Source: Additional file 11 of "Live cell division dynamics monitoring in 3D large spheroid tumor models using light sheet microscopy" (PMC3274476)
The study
The authors build a selective-plane illumination microscope (SPIM) and gel sample holders, and test whether cells can be followed in 3D inside large living spheroids grown from human cancer cells.

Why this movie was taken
It is a 3D reconstruction of a small region of a live spheroid of HCT116 human colon carcinoma cells. No drug treatment is stated for it. Only some of the cells express histone H2B fused to the far-red protein HcRed, which marks chromatin, so unlabelled cells are not seen. The surfaces are computed isosurfaces of the fluorescence: red was assigned to condensed mitotic chromosomes, blue to interphase nuclei. Both colours come from the same reporter. Single panel, perspective view with a background grid. The source recording took stacks of 100 slices, 1 µm apart, every 3 min (10× objective, 37°C, 5% CO2). No clock or scale bar is visible in the frames supplied; the time step between movie frames is not stated.

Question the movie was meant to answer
How do the shape, position and orientation of chromosomes and nuclei in this region of a living spheroid behave over time?

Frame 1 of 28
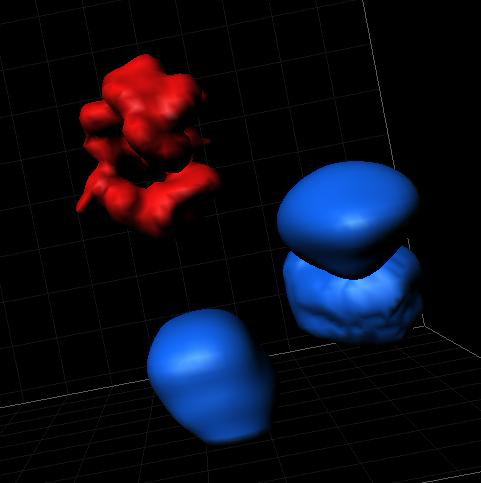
This is a small piece of living HCT116 colon carcinoma tissue, in which cells grow packed against neighbours in three dimensions. H2B-HcRed sits in nucleosomes, so each surface outlines the chromatin of one labelled cell; the apparent gaps between them must be filled by cytoplasm, unlabelled cells and perhaps labelled nuclei that were not rendered. Normally, a cell entering mitosis compacts its chromosomes and loses its nuclear envelope. Spindle microtubules then capture the kinetochores, gather the chromosomes into a metaphase plate and, once all are properly attached, pull the sister chromatids apart. The movie asks how this chromatin moves and turns inside a spheroid, where neighbours and matrix may constrain it, and what nearby interphase nuclei do meanwhile.

One cell is already in mitosis. Its chromosomes form a lumpy mass with projecting arms around an open gap, neither a compact plate nor two separated sets. This fits prometaphase best, when chromosomes often ring the forming spindle, though an early, incomplete separation is not excluded by one view. The three other nuclei appear to be in interphase: two are smooth and rounded, consistent with decondensed chromatin inside an intact envelope. The third, partly hidden behind its neighbour, is furrowed, perhaps from early condensation or a folded envelope, but surface thresholding could also produce this texture.

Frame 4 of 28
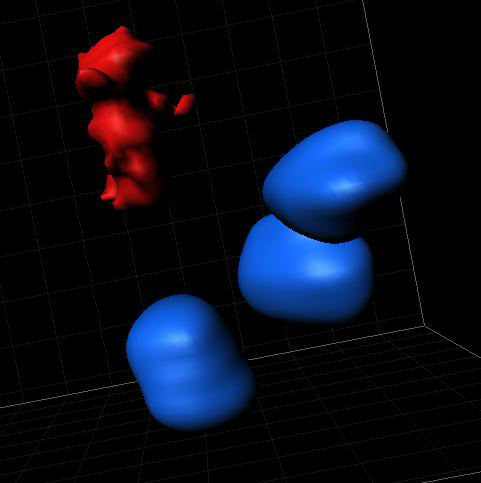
The mitotic cell is gathering its chromosomes toward a metaphase plate. The open, arm-bearing mass first loses its central gap and then narrows step by step into a single irregular column, probably a forming plate seen nearly edge-on. This supports prometaphase and argues against the early separation I left open. Underneath, kinetochore microtubules and chromosome-arm motors are probably drawing chromosomes to the spindle equator. A few small pieces still lie off the column, on the side facing the paired nuclei; they may be chromosomes not yet aligned, which would normally keep the spindle checkpoint active and delay anaphase, though a thresholded surface can also break up thin arms.

The furrowed nucleus is smooth by the next frame and stays so, so its texture was probably a surface artefact rather than early condensation. All four cells shift in broadly the same direction over the last two steps, suggesting movement of the whole spheroid or sample, while the paired nuclei also change tilt and relative position slightly.

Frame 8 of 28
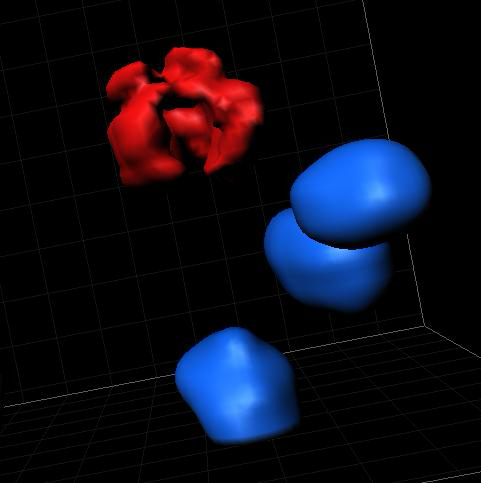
The mitotic cell holds its chromosomes as a plate for several frames and then most likely enters anaphase, as the two sister sets begin to part across the plate. The chromosomes stay in an irregular column, briefly broader with a looser second lobe, until a single step opens them into a lobed ring around a gap with one piece inside. The ring widens across the former column, which is the direction the spindle axis should have if the plate was seen edge-on, and two side masses flank the gap while still joined at one end. A local turn of the plate toward us could also make a ring, since chromosomes around a spindle look like this when viewed near the pole-to-pole axis, so this frame alone does not settle it. The interphase nuclei show no matching turn, so whatever happened is local to this cell.

The lone nucleus becomes notched, then angular with a flattened lower end, while remaining a single body. It may be deforming, or the edge of the imaged volume may be cutting it. All four cells continue their shared drift.

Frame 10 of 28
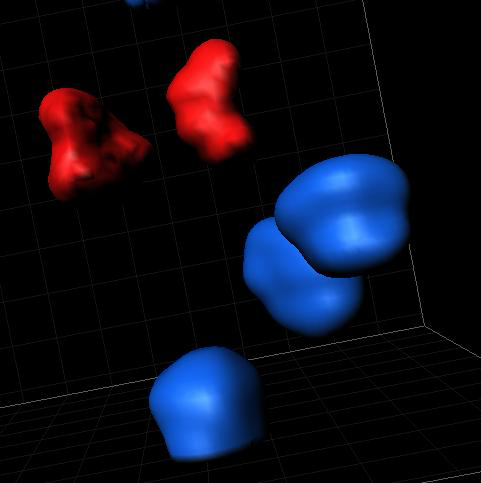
The mitotic cell is in anaphase: it splits its chromosomes into two sets and carries them apart. This step implies that the spindle checkpoint has been satisfied, so APC/C has triggered separase to cut cohesin. Kinetochore fibres then normally shorten while the spindle elongates. The ring's two side masses become distinct bodies by the next frame, move farther apart by roughly a tenth between their centres in the following step, and compact.

One set trails a chromatin projection toward its sister. The projection at first reaches the sister's edge in this view, then shortens and leaves a clear gap, though it persists after the sets are well apart. It may be long arms or a lagging chromosome, perhaps the piece seen inside the ring. The first contact could be a thin connection or only overlap in depth; no continuous bridge remains at the end, though thresholding could hide a thin one.

The neighbouring nuclei remain single and interphase-like. The front paired nucleus becomes grooved and the lone nucleus rounds on top, showing modest change in shape during the continuing shared drift.

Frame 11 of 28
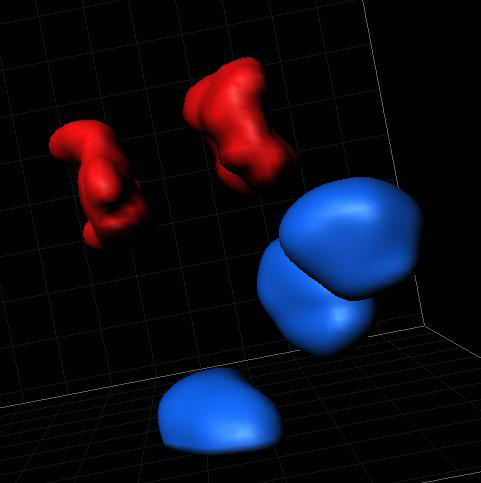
The dividing cell carries its two sister chromosome sets farther apart, continuing into later anaphase. Both sets share the drift of the neighbouring nuclei, but the distance between their centres still grows by roughly a tenth as seen in this view, while the division axis tilts by only a few degrees. The clear space between their facing surfaces more than doubles, largely because the trailing chromatin is drawn in. Spindle elongation (anaphase B) is probably contributing, with antiparallel microtubules sliding apart at the midzone and cortical dynein pulling on the poles, though the spindle itself is unlabelled.

The trailing projection has largely drawn back into its own set, which is now narrower and hooked. This favours long arms or a laggard catching up over a persistent bridge. Both sets remain lobed and grooved, so there is no sign yet of rounded, decondensing daughter nuclei.

The groove in the front paired nucleus disappears, so it was probably surface fluctuation. The lone nucleus looks shorter above a flat base, which suggests the imaged volume is cutting it off.

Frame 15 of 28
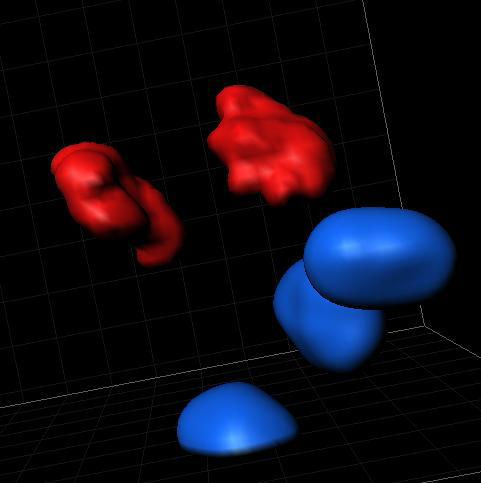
The dividing cell is finishing chromosome separation: its two sister sets move only slightly farther apart, by about a tenth between centres in this view, and the clear gap between them no longer widens. Spindle elongation is therefore probably ending. Meanwhile the division axis rocks, tilting by roughly 10 degrees in the first step and then swinging back past its starting angle. Unequal pulling on the two poles could do this, as could cell-shape change during cytokinesis, but neither spindle nor membrane is labelled.

Both sets also tilt the same way, and the one nearer the paired nuclei turns from a narrow column into a broad, lobed mass. Seeing a plate of chromosomes more face-on would explain part of this, and early decondensation probably contributes: in the companion raw-fluorescence projection, whose daughters follow the same timing, spacing and axis, both sets have by now dimmed by around 40% since separating and cover a larger area. Its blunt fingers are probably chromosome arms. The sister set carries a hooked strand that looks detached, then rejoins along its side, so it is more likely part of a curved plate than a lost chromosome. The rendered surfaces do not yet look like smooth daughter nuclei.

The front paired nucleus becomes a flatter-looking, smooth ellipsoid, by turning or changing shape. The lone nucleus remains cut off by the imaged volume.

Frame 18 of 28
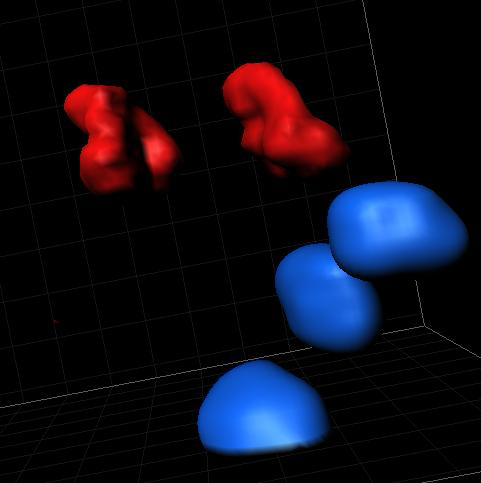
The dividing cell has stopped pulling its sister chromosome sets apart: the distance between them peaks and then stays about constant in this view, so spindle elongation has probably ended. The division axis swings by roughly 10 degrees, because the set farther from the paired nuclei moves well beyond the shared drift. This continues the earlier back-swing. Cortical pulling on the spindle could do this, as could cytokinesis or shifting unlabelled neighbours repositioning the daughters.

The set nearer the paired nuclei narrows back to a bent column, which favours a change of tilt over simple growth. Its sister opens into two limbs around a gap. This probably shows curved or ring-like chromatin from a new angle, since late-anaphase chromosomes often curve around the spindle pole. Both surfaces remain lobed, but that does not show that the chromatin is still condensed. In the companion raw fluorescence of what appears to be the same division, the two daughters are by now less than half as bright as when they separated and have broadened, so telophase decondensation is probably well under way.

The lone nucleus shrinks and then grows taller as the shared drift reverses, supporting a nucleus cut by the volume's edge. The front paired nucleus becomes more tapered, by turning or deforming.

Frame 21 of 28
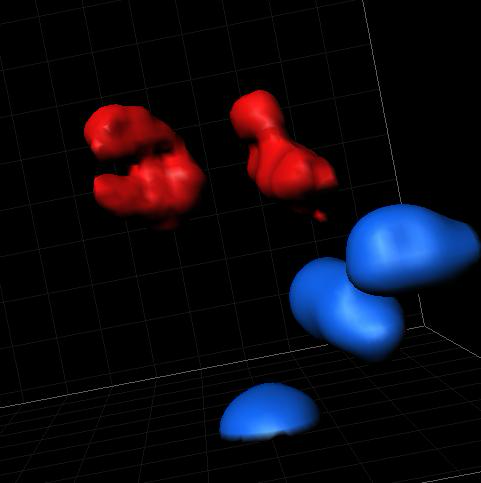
The dividing cell's two daughters settle closer together, by roughly a sixth in this view, mostly in the first step, while their axis keeps its new angle. The approach could be spindle disassembly or daughters settling back during or after cytokinesis, but tilt in depth would also shorten the visible distance. The end of separation, followed by this approach, fits telophase or later rather than continuing anaphase.

The set farther from the paired nuclei turns from two limbs into a ring around a hole, then a C open away from its sister. This strengthens the reading of curved chromatin wrapped around its spindle pole. Its sister remains a column with a narrow waist and blunt arms; the small piece beside it is probably a thresholded tip. The rendered surfaces stay lobed, yet the companion raw fluorescence shows both daughters as single bodies about as dim as at the end of the last interval, so the rough outline probably follows brightness variations inside decondensing nuclei.

The rear paired nucleus develops a lasting indentation toward its neighbour, and the front one tapers further. A narrow gap opens between them for one frame and closes again, so their contact in this view is changing with the drift. Local crowding or cytoskeletal forces may be bending these interphase nuclei. The lone nucleus's height still follows the back-and-forth shared drift, as expected from edge clipping.

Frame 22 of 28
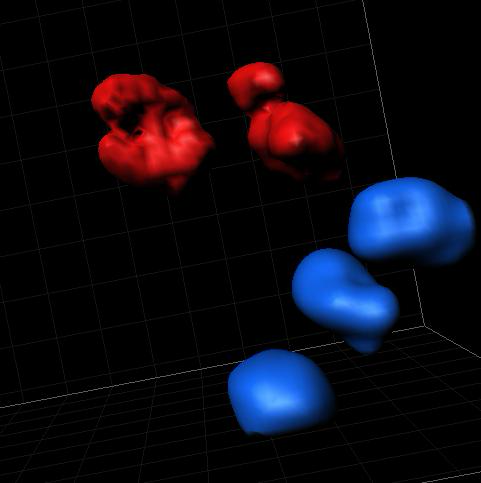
The two daughters hold their positions after separating. Their spacing and axis change little beyond the shared drift, which fits a cell whose spindle has finished its work. The C-shaped set closes back toward a ring with a small hole, again consistent with curved chromatin around its former spindle pole. Its sister's waist tightens until one lobe looks almost separate. That lobe is probably joined by chromatin near the surface threshold rather than lost, since the companion raw fluorescence shows one undivided, rather dim body here. The lobed surfaces therefore do not place the cell in anaphase; telophase or early G1 is more likely.

The paired interphase nuclei shift relative to each other: the rear one follows the upward drift much less, reopening the narrow gap seen two frames earlier. Its indentation remains but looks shallower, so overlap had probably exaggerated it, and direct nuclear contact is not needed to maintain it. A small bulge appears at its lower end, while the front nucleus becomes blunter and dimpled; turning, deformation or thresholding could explain these changes. The lone nucleus gains height with the drift above an almost fixed base, further supporting edge clipping over growth.

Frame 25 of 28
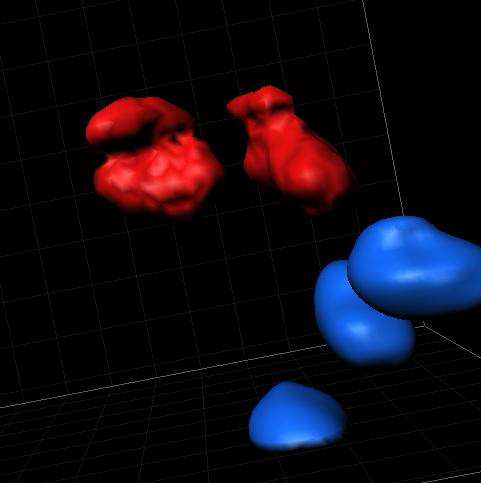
The two daughters hold their spacing and axis, so no further segregation is taking place. The set farther from the paired nuclei splits into two arcs, rejoins as an open ring, then ends as a broad, knobbly mass with a groove where the hole was. These reversals point to thin chromatin crossing the surface threshold more than chromatin moving apart. The other set's lobe stays pinched off, then rejoins by a broad neck, supporting one continuous body. In the companion raw fluorescence both daughters are steady, single and dim, with the one nearer the paired nuclei broad and rounded. They are therefore probably decondensed nuclei in late telophase or early G1 that the rendering still draws as mitotic chromatin.

The front interphase nucleus drops faster than its rear neighbour and overlaps it in this view, so the earlier gap did not last. The rear nucleus's bulge grows, then vanishes as the tissue drifts downward. Its flat end suggests clipping at the volume's edge, so it may have been part of another nucleus merged by thresholding rather than a deformation. The lone nucleus is again cut shorter.

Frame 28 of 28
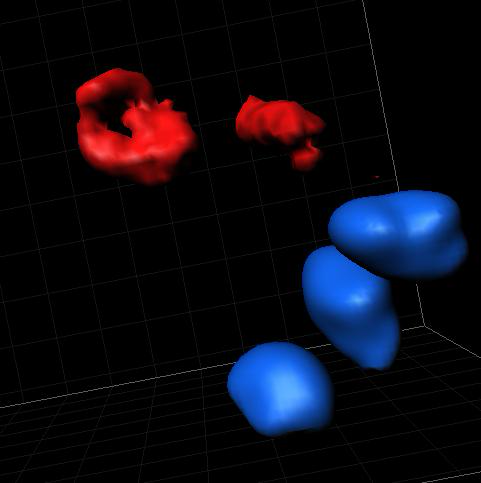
The movie ends with two separated daughters whose spacing and axis change little, so segregation is long over. The set farther from the paired nuclei reopens into a C and then a ring with a wide hole, so its filling was not lasting and was more likely a tilt or threshold effect.

Its sister's surface loses the upper lobe and shrinks to a small, irregular mass with a thinly attached lobe below. The chromatin itself is probably not being lost: in the companion raw fluorescence of what appears to be the same division, this daughter is the broader and dimmer of the two, a single rounded body, and its size is steady. Decondensed H2B falling below the surface threshold explains the shrinkage best. No smooth interphase surface replaces it, but the rendering may simply have kept both daughters in the mitotic class, so the cell has more likely reached early G1 than stayed in anaphase.

The front interphase nucleus flattens and gains a shallow groove, without dividing. As drift carries the tissue upward, the lone nucleus appears taller and rounder, while the rear nucleus's lower extension returns and tapers, both consistent with less edge clipping.

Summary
Dividing HCT116 cells compact their chromosomes, gather them on a spindle and, once cohesin is cut, pull the sister sets apart while neighbouring cells remain in interphase. H2B-HcRed shows only the chromatin, so the spindle, membranes and unlabelled cells are inferred. This movie carries no clock, but a companion raw projection appears to show the same division frame for frame, with a clock running at 3 min per frame.

In frame 1 one labelled cell is mitotic, probably in prometaphase, with chromosomes around an open gap. By frame 4 they form a column, probably a metaphase plate near edge-on. The plate opens into a lobed ring at frame 8, probably early anaphase, and two sets are distinct from frame 9, with a clear gap by frame 10. Their centres move apart by nearly half until about frames 15–16, some 20 min after the split if the match holds, then come back by roughly a sixth between frames 18 and 21. The surfaces stay irregular to frame 28, but the raw fluorescence dims to less than half and broadens by about frames 17–18, so the daughters probably decondense without the surfaces showing it.

Three interphase nuclei persist without dividing. They share a back-and-forth drift, probably of the spheroid or sample, and change shape or tilt modestly.

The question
The movie answers this partly. Mitotic chromosomes change shape and position most: they gather into a plate (frames 1–4), split (8–10), separate (9–16), then approach slightly and hold (18–28). The division axis rocks during separation, tilting by roughly 15 degrees between frames 9 and 12, then swings back by more than 20 degrees by frame 18 and stays near that angle. Interphase nuclei stay single. Most of their displacement is shared, but the front one becomes flatter (frames 10, 15, 28) and the paired nuclei briefly part and rejoin in this view (frames 20–23).

One fixed view cannot separate tilt from deformation. Thresholding alters texture, size and connections, so a lobed mitotic surface does not prove condensed chromosomes, and the volume's edge probably clips the lone nucleus. One division and no scale bar prevent speeds or generalisation.

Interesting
1. The daughters keep a mitotic-class surface for about 20 frames after splitting, which would look like a very slow mitotic exit. The companion raw signal argues otherwise: both daughters lose more than half their peak brightness within about 25–30 min and then stay steady, while the whole field fades much less. Moderate confidence, as projection and bleaching also affect brightness. A fixed intensity threshold and a nuclear-envelope marker would test it.

2. The sister surfaces end unequal: one is an open ring, the other a shrinking mass, after one trailed a projection in frames 9–10. Unequal surfaces are probably not missegregation, because the shrinking surface belongs to the broader, dimmer daughter in the raw projection. Moderate confidence. Integrated H2B signal per daughter in the raw stack and kinetochore labelling would test it.

3. The division axis rocks during and after separation, while the line joining the interphase nuclei shows no matching turn. Cortical forces, cytokinesis or neighbour crowding could reposition the daughters. Oscillating dividing cells, poorly defined segregation planes and failed cytokinesis were reported in spheroids of other cell types (PMC5438690), so the later approach of these daughters raises the question of whether they separated fully. High confidence in the rocking, low in its cause. True 3D angles across many divisions, with membrane and tubulin markers and dynein or myosin inhibition, would test it.

